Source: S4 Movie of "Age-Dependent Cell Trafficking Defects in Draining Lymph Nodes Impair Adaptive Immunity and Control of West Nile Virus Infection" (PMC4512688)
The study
The authors infect adult (4-month-old) and old (18-month-old) C57BL/6 mice with West Nile virus and study immune responses in the draining lymph node. They transfer dye-labelled lymphocytes into infected mice and film them by two-photon microscopy.

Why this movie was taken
It is part of the B cell experiments. CD19+ B cells from adult mice (green) and old mice (blue) were labelled with different fluorescent dyes and transferred into adult mice infected under the skin 48 hours earlier with the Kunjin strain. About six hours after transfer, the draining lymph node was removed, kept in warm oxygenated medium and imaged as a 3D volume. The caption says lymph node, although the main text cites this movie beside spleen data. There is one panel; the white box outlines the imaged volume. The printed clock (min:s) runs from 0:00 to 31:23, about 25 s per frame. Scale bar 50 µm.

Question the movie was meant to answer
How do B cells from adult and old donors move within the tissue, and do the two groups differ in speed or displacement?

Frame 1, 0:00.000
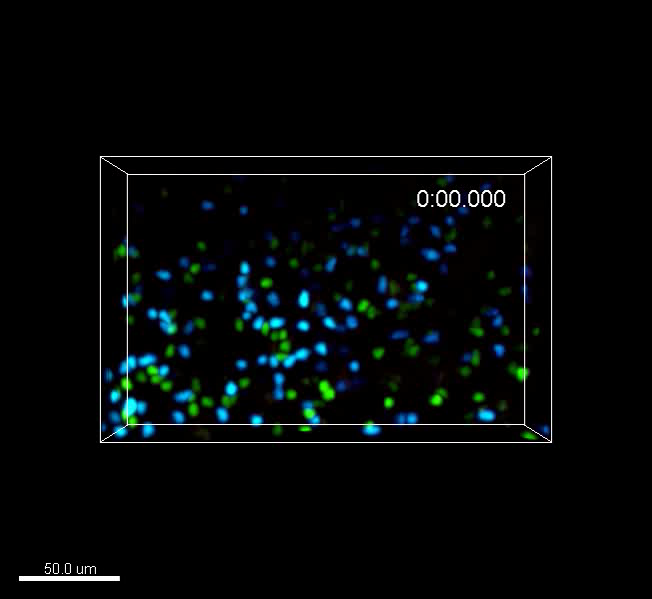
Transferred B cells from adult and old donors share one lymph node, so this experiment asks whether ageing changes how B cells themselves migrate. Because both populations sit in the same adult, virus-infected host, they meet the same stroma and chemokines, and a consistent difference would point to the cells rather than an aged environment.

In other work, blood-borne B cells enter nodes through high endothelial venules, then use CXCR5 to enter follicles and scan CXCL13-expressing stroma; normal B cells in mouse popliteal nodes averaged about 8 µm/min with a wide spread (PMC9627044). Viral infection can change entry itself, making B cells depend more on EBI2 and its oxysterol ligands (PMC11845304).

By six hours after transfer, both donor groups have reached the tissue and intermingle, so old B cells have not failed to home; unequal brightness and unknown input prevent comparing homing efficiency. The labelled cells are mostly about 4–8 µm across, round or slightly elongated, as expected of small lymphocytes. The dark spaces are probably packed with unlabelled host cells. Labelled cells are denser on one side, and some old-donor cells line up in a curved chain, perhaps along stroma or a vessel, though neither is labelled. Elongation hints at crawling, but one frame cannot show speed or displacement.

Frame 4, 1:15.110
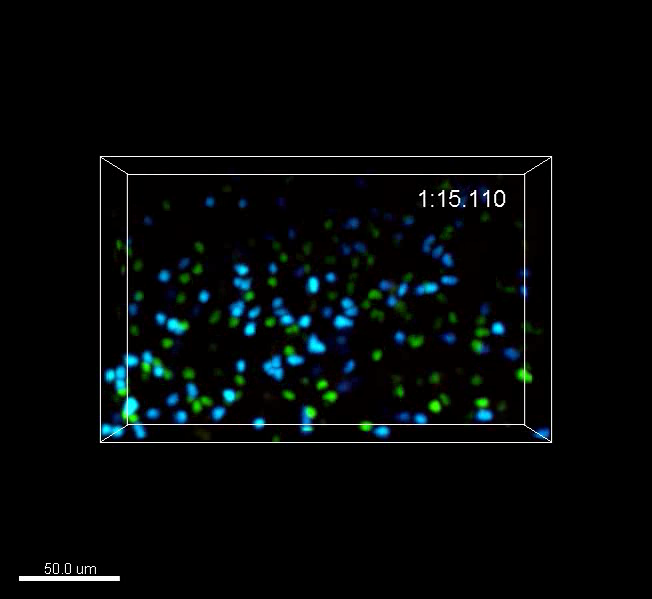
B cells from both donor ages are actively crawling, each on its own path. Over 75 seconds some neighbours shift by about a cell diameter in different directions while others stay almost put, including a large bright body at the dense edge that is mainly old-donor but touches adult-donor signal; tissue drift would carry them all together. One bright old-donor cell stretches and travels roughly 8–9 µm, near 7 µm/min. That is a fast cell: about half of the labelled cells of either age shift 3 µm or less. Adult-donor cells that began as a tight file also spread apart.

The curved old-donor chain loosens into separate cells, so it was not a stable cell aggregate; it may still have reflected a shared stromal route. Nearby, other old-donor cells converge into a compact group, although cells at different depths can appear to touch in this projection.

Underneath, actin-driven shape change probably powers these steps, guided by chemokine and stromal contacts. Old B cells are clearly motile, but this interval is too short to compare the groups.

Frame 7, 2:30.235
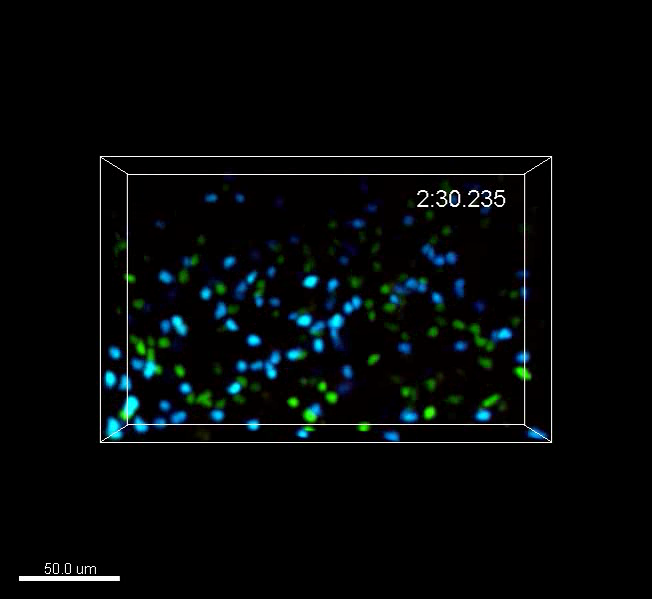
Donor B cells keep crawling and make only brief contacts. The compact old-donor group loosens over about 50 seconds and spreads into an open row by the end, so it was a passing encounter or an overlap in depth rather than lasting adhesion.

Displacement varies within each donor group. One old-donor cell leaves its neighbours, stretching and then rounding as it covers about 7 µm, while another rounds up almost in place. The longest clear run here is made by an adult-donor cell: it pulls away from a touching adult-donor neighbour, stretches, and rounds up about 9 µm away, near 7 µm/min. Other bright adult-donor cells barely move. The large bright body at the dense edge also remains fixed, which again argues against whole-tissue drift.

The stretch-and-round cycle fits amoeboid crawling, probably driven by actin at the front and myosin contraction at the rear. Stationary cells could be pausing, held by local contacts, moving in depth or damaged. With movers and slow cells in both groups, no age difference is evident by eye; that needs full 3D tracks.

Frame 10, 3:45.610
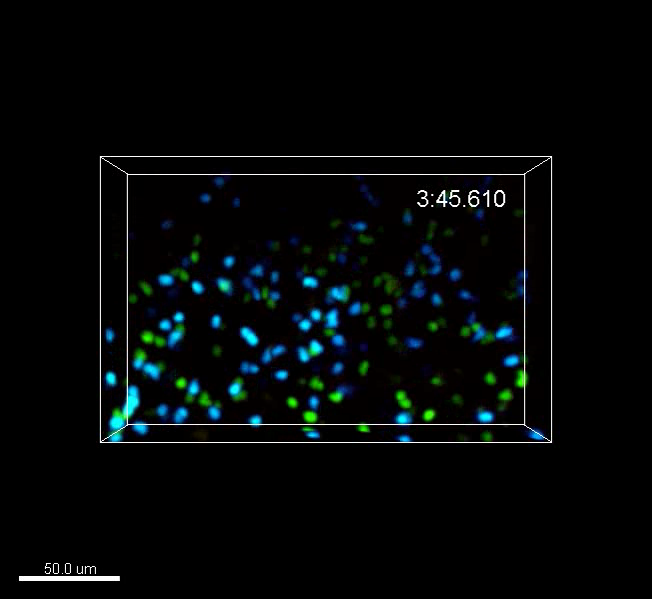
Donor B cells of both ages continue their independent searching, and some adult-donor cells keep pace with old-donor ones. An adult-donor cell stretches along its path near the edge of the volume, advances roughly 7–8 µm, mostly in the first 50 seconds, then rounds and slows. In the denser region, an old-donor cell covers about 8 µm toward an almost stationary neighbour, about half of it in the first 25 seconds. Both average about 6 µm/min, though two hand-picked cells cannot compare the groups.

The moving old-donor cell ends flush against its neighbour, so the elongated body there is two cells rather than one polarised cell. Elsewhere, a small old-donor group opens as one member moves off about 5 µm, while an adult-donor cell stays beside an old-donor cell throughout. Such mixed pairing suggests shared space, probably common stromal paths or crowding, rather than sorting by age; depth overlap could also mimic contact. Nothing here shows antigen recognition or specific adhesion.

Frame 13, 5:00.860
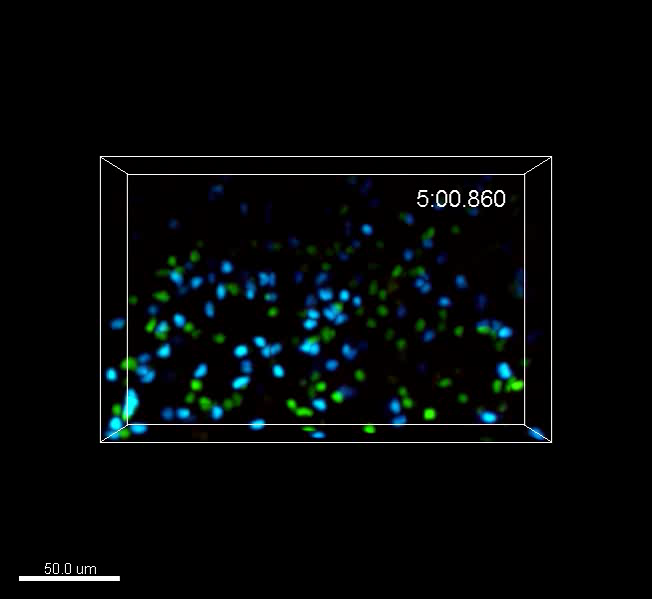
Donor B cells keep crawling, and the flush old-donor pair parts, supporting the earlier view that it was two cells. The pair pivots, then draws apart until the cells are about 10 µm centre to centre, so the contact was brief with no sign of stable adhesion.

Nearby, an old-donor cell elongates along its path and travels about 9 µm, roughly 7 µm/min. A bright adult-donor cell then moves about 7–8 µm into the space it left. This fits B cells of both ages using the same gaps or stromal paths, though following by chance is equally possible. Another old-donor cell hesitates for 25 seconds, then advances about 6–7 µm, so short pauses probably shape average speed as much as crawling does.

An overlapping mixed-age pair also resolves into two neighbours. The bright body at the dense edge stays in place but is now drawn out lengthwise, with adult-donor signal at its lower end, so it is probably more than one cell. Movers and slow cells still occur in both groups, so no age difference is evident by eye.

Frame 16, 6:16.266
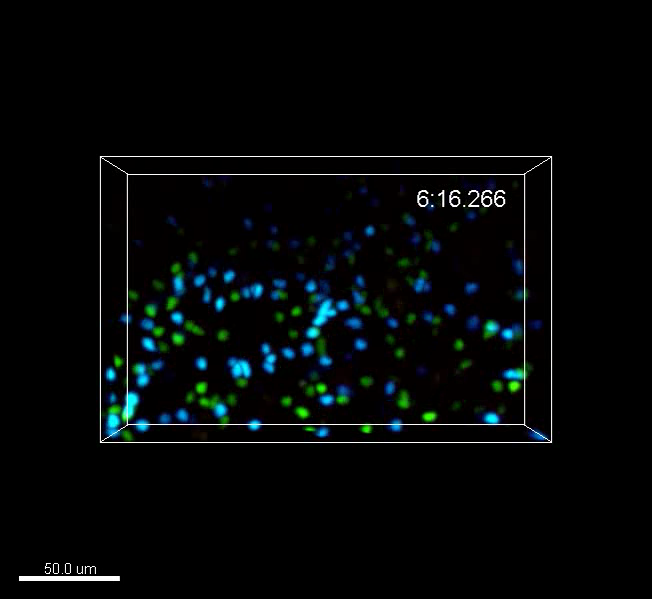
Donor B cells keep crawling on independent paths, and an adult-donor cell makes the fastest clear run so far. This dim cell, in a sparser part of the volume, picks up speed and covers about 14 µm in 75 seconds, near 11 µm/min, so adult-donor cells are not the slower group; their dimness only makes them easier to miss.

Two old-donor cells pass within about 7 µm in opposite directions, each covering roughly 6–7 µm at 5–6 µm/min. Neighbours moving oppositely cannot be carried by drift or flow, so this is self-powered migration; it also suggests that any guidance there is weak, or that the local paths can be used both ways.

Elsewhere, two old-donor cells approach from about 15 µm apart. Both are elongated along the way, then round and lie side by side by the end. Several others gather into a branched column too long to be one lymphocyte. Earlier groups dispersed, so these are probably transient meetings at gaps or stromal junctions, although overlap in depth could exaggerate contact. Slow cells are about equally common in the two groups, and hidden depth motion still prevents an age comparison by eye.

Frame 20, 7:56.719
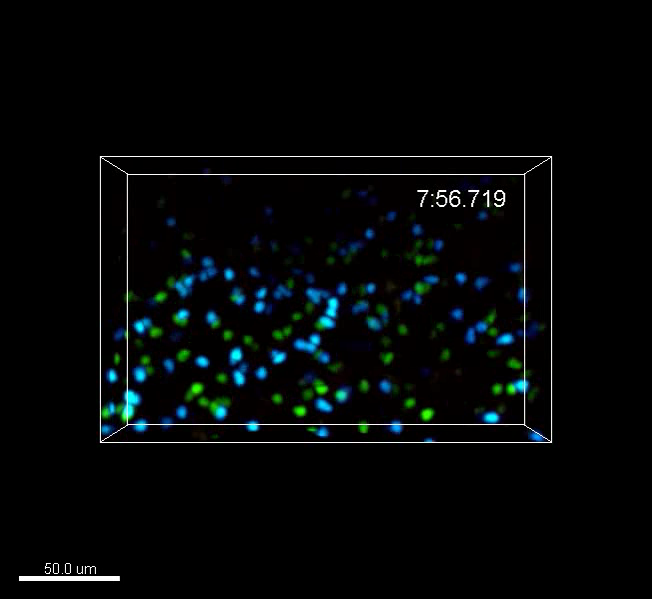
Donor B cells keep breaking contacts and forming new ones while crawling. The fast adult-donor cell holds its course: it covers another 14 µm or so in 100 seconds, near 9 µm/min, so at least some B cells migrate persistently for minutes.

The two old-donor cells that had met side by side pivot into a stack within 25 seconds, then separate to about 11 µm between centres, so their contact was brief. The branched old-donor column also breaks up, supporting the view that it was several cells.

The clearest new encounter is between ages. An old-donor cell travels about 8 µm, roughly 5 µm/min, while an adult-donor cell covers a similar distance at about 6 µm/min over the last 75 seconds, and they end overlapping or touching. Shared stromal routes or chance meetings in crowded tissue could explain this; neither stroma nor antigen is labelled.

The bright body at the dense edge resolves into two lobes: an old-donor cell above, and below it a fixed body carrying both dyes, either an adult and an old cell pressed together or a phagocyte that took up both. It is a good tissue landmark, arguing against drift, but says nothing about old B cells alone.

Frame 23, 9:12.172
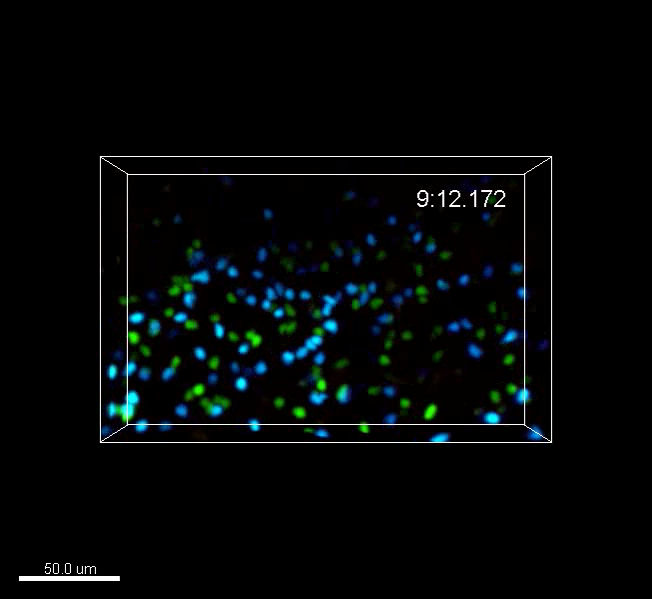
Donor B cells keep crawling past one another, and contacts between ages prove as short-lived as those within one age. An old-donor cell advances about 7 µm, roughly 6 µm/min, across an adult-donor neighbour, which then emerges behind it. Another mixed pair separates to about 10 µm between centres. Neither encounter suggests strong adhesion, and the first may be two cells passing at different depths.

Two compact old-donor groups also open into a loose row, again pointing to brief crowding. Nearby, four old-donor cells form a file about 26 µm long, mainly because a trailing cell closes in by 4–5 µm while the others shift little. This looks more like slowing along a shared gap or stromal strand than a moving convoy, though the stroma is unlabelled.

At the volume's edge, an elongated old-donor cell comes further into view. Cells crossing such borders shorten tracks and can bias displacement measurements, so age groups need comparison over matched durations.

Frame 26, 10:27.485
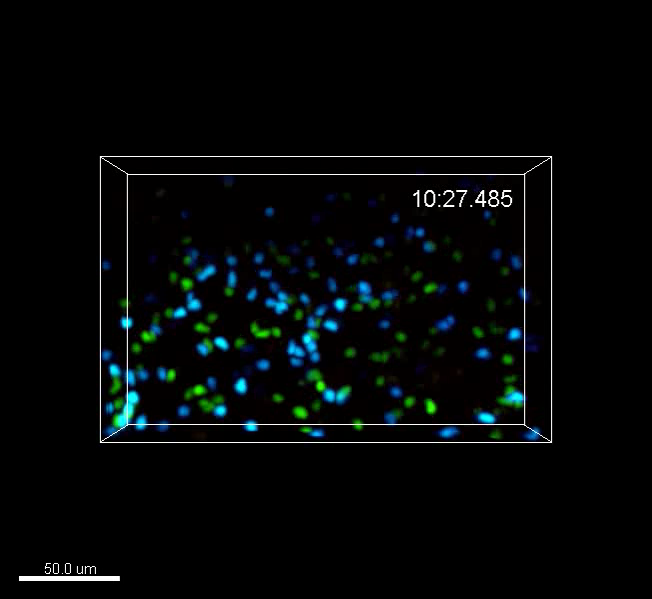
B cells from both donor ages keep crawling in opposing directions through the same small region. An adult-donor cell moves steadily past a nearly stationary old-donor neighbour, covering about 9 µm (roughly 7 µm/min), while an old-donor cell close by advances 6–7 µm the other way. This traffic again rules out drift and suggests no strong shared directional cue there.

Two overlapping adult-donor cells also separate to about 13 µm between centres, mostly within 50 seconds; one ends beside other adult-donor cells. Another adult-donor cell stretches as it advances, then shortens and slows, consistent with amoeboid crawling.

The old-donor file loses its line and folds into two adjacent clumps. That weakens my suggestion of a single strand or gap, although a branching stromal junction could still gather cells. One mixed-age pair pivots without parting for 75 seconds, so contacts vary in duration; overlap in depth remains possible. Adult-donor cells can match old-donor speeds, but these tracks cannot show equal averages.

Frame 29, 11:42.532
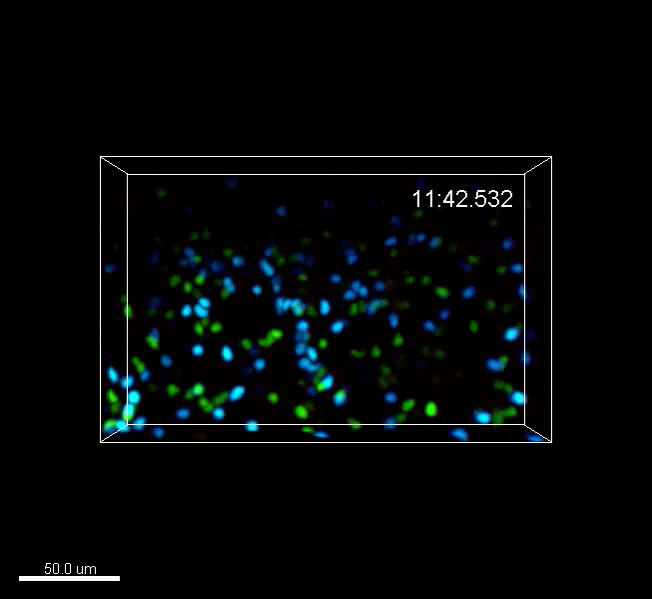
Donor B cells keep crawling and breaking contacts, and here adult-donor cells provide some of the clearest movement. One touching mixed-age pair parts in opposite directions: the old-donor and adult-donor cells each travel about 7 µm, mostly after the first 25 seconds, ending about 15 µm apart. Another adult-donor cell leaves a nearly stationary old-donor neighbour and advances about 9 µm, over 7 µm/min. These partings make lasting adhesion unlikely.

The old-donor clumps first pack together, then draw out into a column along the site of the earlier file. That re-formation modestly revives the idea of a shared stromal route or gap, though crowding or depth overlap could also line cells up.

A nearby bright old-donor body splits and dims, perhaps as its cells part or move deeper, motion this view underestimates. Some cells of both ages still barely move, so differences within each group remain obvious, but no age difference is evident by eye.

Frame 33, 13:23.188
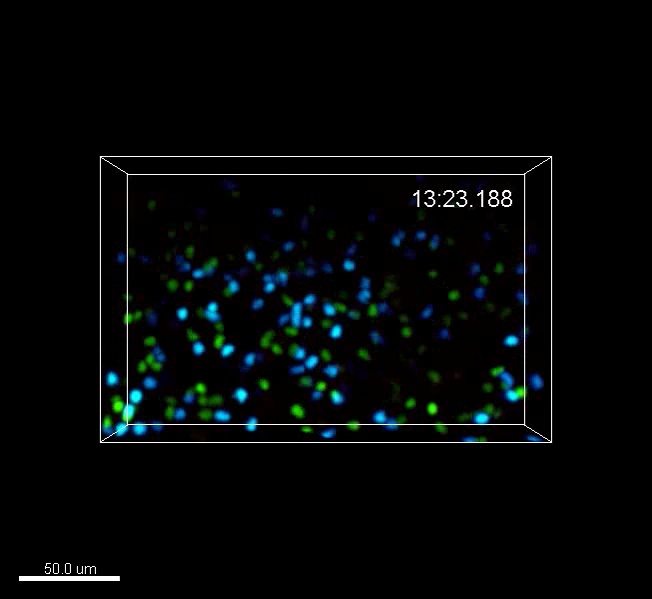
Donor B cells keep breaking up and rebuilding their groupings because each cell follows its own path. The old-donor column splits in the middle, leaving about 15 µm between the cells on either side, and an adult-donor cell crawls about 8 µm (near 5 µm/min) to the edge of that opening. In the lower part, two old-donor cells converge: one travels sideways about 8 µm, while the other leaves an almost stationary adult-donor neighbour and covers 6 µm. They end overlapping or touching. The row above pivots into a short upright stack.

Such turnover argues against a cohesive cluster. A shared stromal junction could still bring cells together repeatedly, but crowding could too, and depth overlap exaggerates contact.

Elsewhere, an old-donor cell advances steadily for 10–11 µm, over 6 µm/min, while the body carrying both dyes at the dense edge stays fixed and the bright old-donor cell above it is now clearly separate. Movers and slow cells persist in both groups, so still no age difference is evident by eye.

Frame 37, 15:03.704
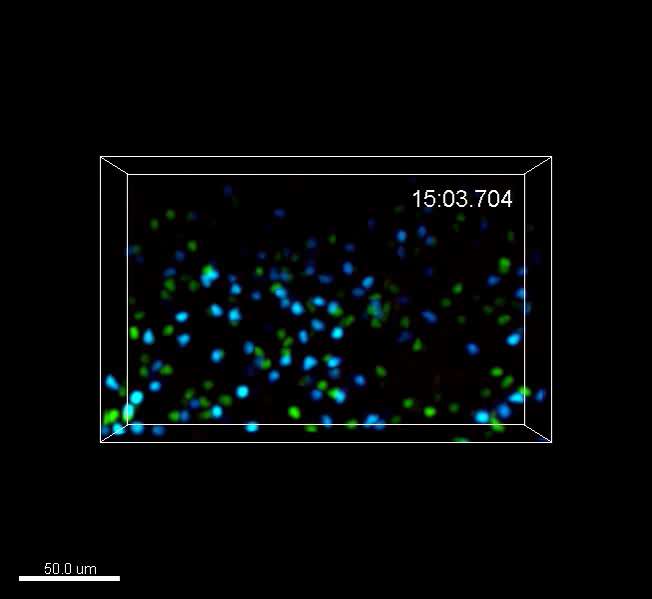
Donor B cells of both ages keep crawling, and the groupings built earlier come apart. The upright old-donor stack opens into three separate cells: one stays nearly put while the other two end about 13–14 µm from it. Just below, the converging old-donor cells also part, and one travels about 12 µm at roughly 7 µm/min. Repeated dispersal makes shared gaps or crowding likelier than lasting adhesion.

Two adult-donor cells approach from about 23 to 7 µm apart. One stretches and advances steadily for about 10 µm, while the other covers most of its 8 µm in the first 50 seconds and then slows. A mixed-age group stays compact for over a minute, though depth overlap may contribute.

The fastest clear run belongs to a dim old-donor cell, which stretches along an almost straight path and covers about 15–16 µm, near 9 µm/min. It brightens sharply on the way, probably also moving toward shallower tissue; such depth movement would make these in-plane estimates too low. Both ages still include fast cells and almost stationary ones, so no age difference is evident by eye.

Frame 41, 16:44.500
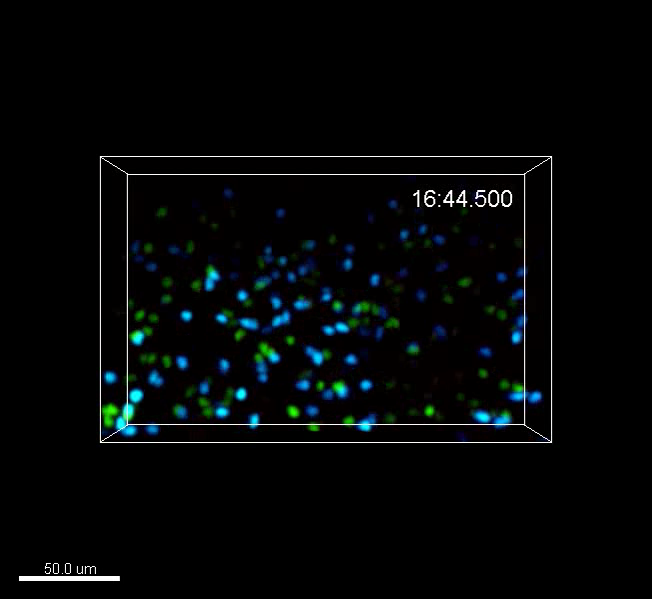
Donor B cells of both ages keep crawling, and some now stay together as they move. An adult-donor cell and the old-donor cell touching it shift the same way, by about 8 and 6 µm, and join other adult-donor cells in a compact mixed group. Shared stromal paths or crowding could steer such a pair without adhesion. Another mixed-age cluster, one adult-donor cell with about two old-donor cells, stays together almost in place for the whole 100 seconds. Contact times therefore vary more than my emphasis on brief encounters implied, although depth overlap may contribute and no antigen or synapse is labelled.

Old-donor crawling is uneven. One cell covers about 4 µm in the first 50 seconds and 7–8 µm in the next; another stretches along its path and advances 8 µm at about 5 µm/min, while its neighbour moves 4–5 µm and then halts. Such changes of pace probably reflect bursts of actin-driven crawling between pauses, so these short tracks still cannot separate the ages.

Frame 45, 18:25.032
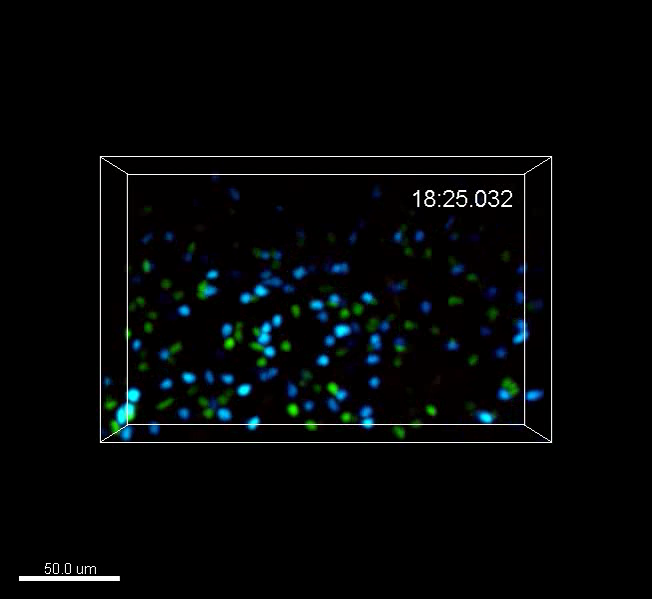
Donor B cells keep regrouping as old-donor cells gather from different directions beside slower neighbours. Three central old-donor cells come together above one that shifts only about 3 µm, making a short column of four. The cell arriving from the far side travels about 10 µm, near 6 µm/min, so the column forms by convergence rather than by cells moving as a convoy. A gap or stromal junction could collect them, but crowding and depth overlap could do the same.

Contacts last for different times. Two old-donor cells overlap within 25 seconds and stay compact, while a nearby old-donor pair parts to about 10 µm. A mixed cluster, probably the one that had held together, opens as one old-donor cell moves about 8 µm from the other, which remains beside the adult-donor cell.

An adult-donor cell covers about 7 µm, mostly in the first 50 seconds, then halts. Its move-and-pause rhythm resembles that of the old-donor cells, so no age difference is evident by eye.

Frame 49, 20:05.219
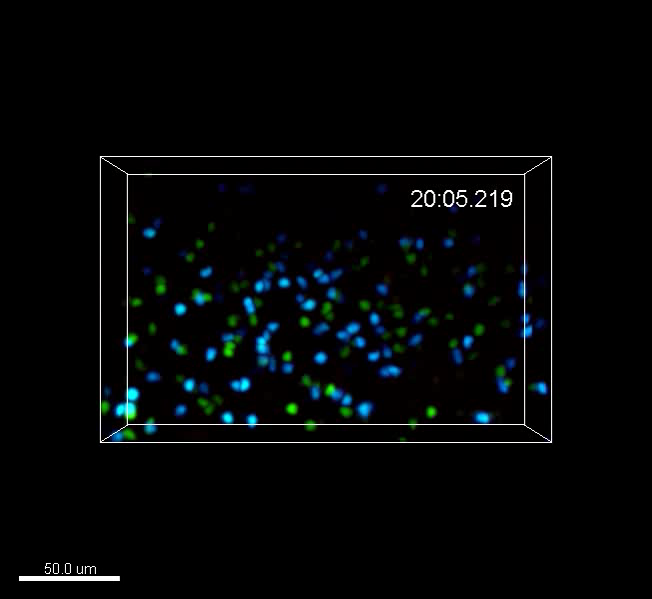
Donor B cells keep crawling, but several new and existing groupings persist for the whole 100 seconds. The central old-donor column holds together, shifting only a few µm as its members pack and pivot. A mixed-age pair in the lower part also stays in contact while the next old-donor cell moves about 7 µm away from its original position. Shared gaps or stromal contacts could hold slow cells together without specific adhesion, although depth overlap may contribute.

Movement still brings both ages together. Below the column, a stretched old-donor cell travels about 11 µm (6–7 µm/min) and rounds up beside an adult-donor cell that approaches by 5 µm, closing their separation from about 22 to 6 µm. An adult-donor cell appears to cover about 12 µm to join an almost stationary adult-donor neighbour, while two old-donor cells near the dense middle converge by moving roughly 12 and 8 µm. Fast and slow cells therefore remain in both groups, with no age difference evident by eye.

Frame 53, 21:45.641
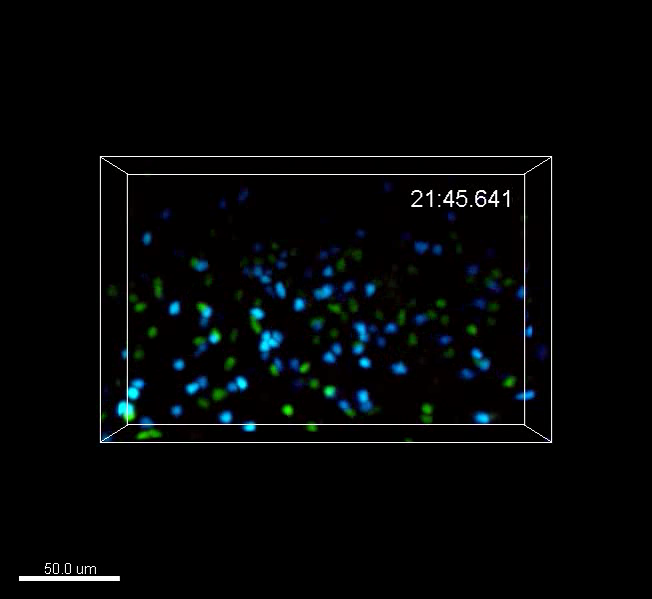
Donor B cells now tighten some contacts while leaving others. The central old-donor column folds into a compact clump of about four as its upper member closes in by 6 µm. The lowest body, which contains signal from both ages, drifts off by a similar distance. A shared gap or stromal junction could gather these cells, but depth overlap may exaggerate contact, and the partial break-up argues against a firmly bound group.

Staying in contact does not always mean stopping. Just below, an adult-donor cell slides around an old-donor neighbour, covering about 10 µm (near 6 µm/min) while their centres stay 5–6 µm apart. This suggests weak adhesion or crowding that lets cells roll past each other. Beside the clump, an old-donor cell advances steadily for about 9 µm, slightly over 5 µm/min, and ends overlapping an adult-donor cell.

A bright adult-donor cell and an old-donor pair barely move, so speeds still overlap between ages and no difference is evident by eye.

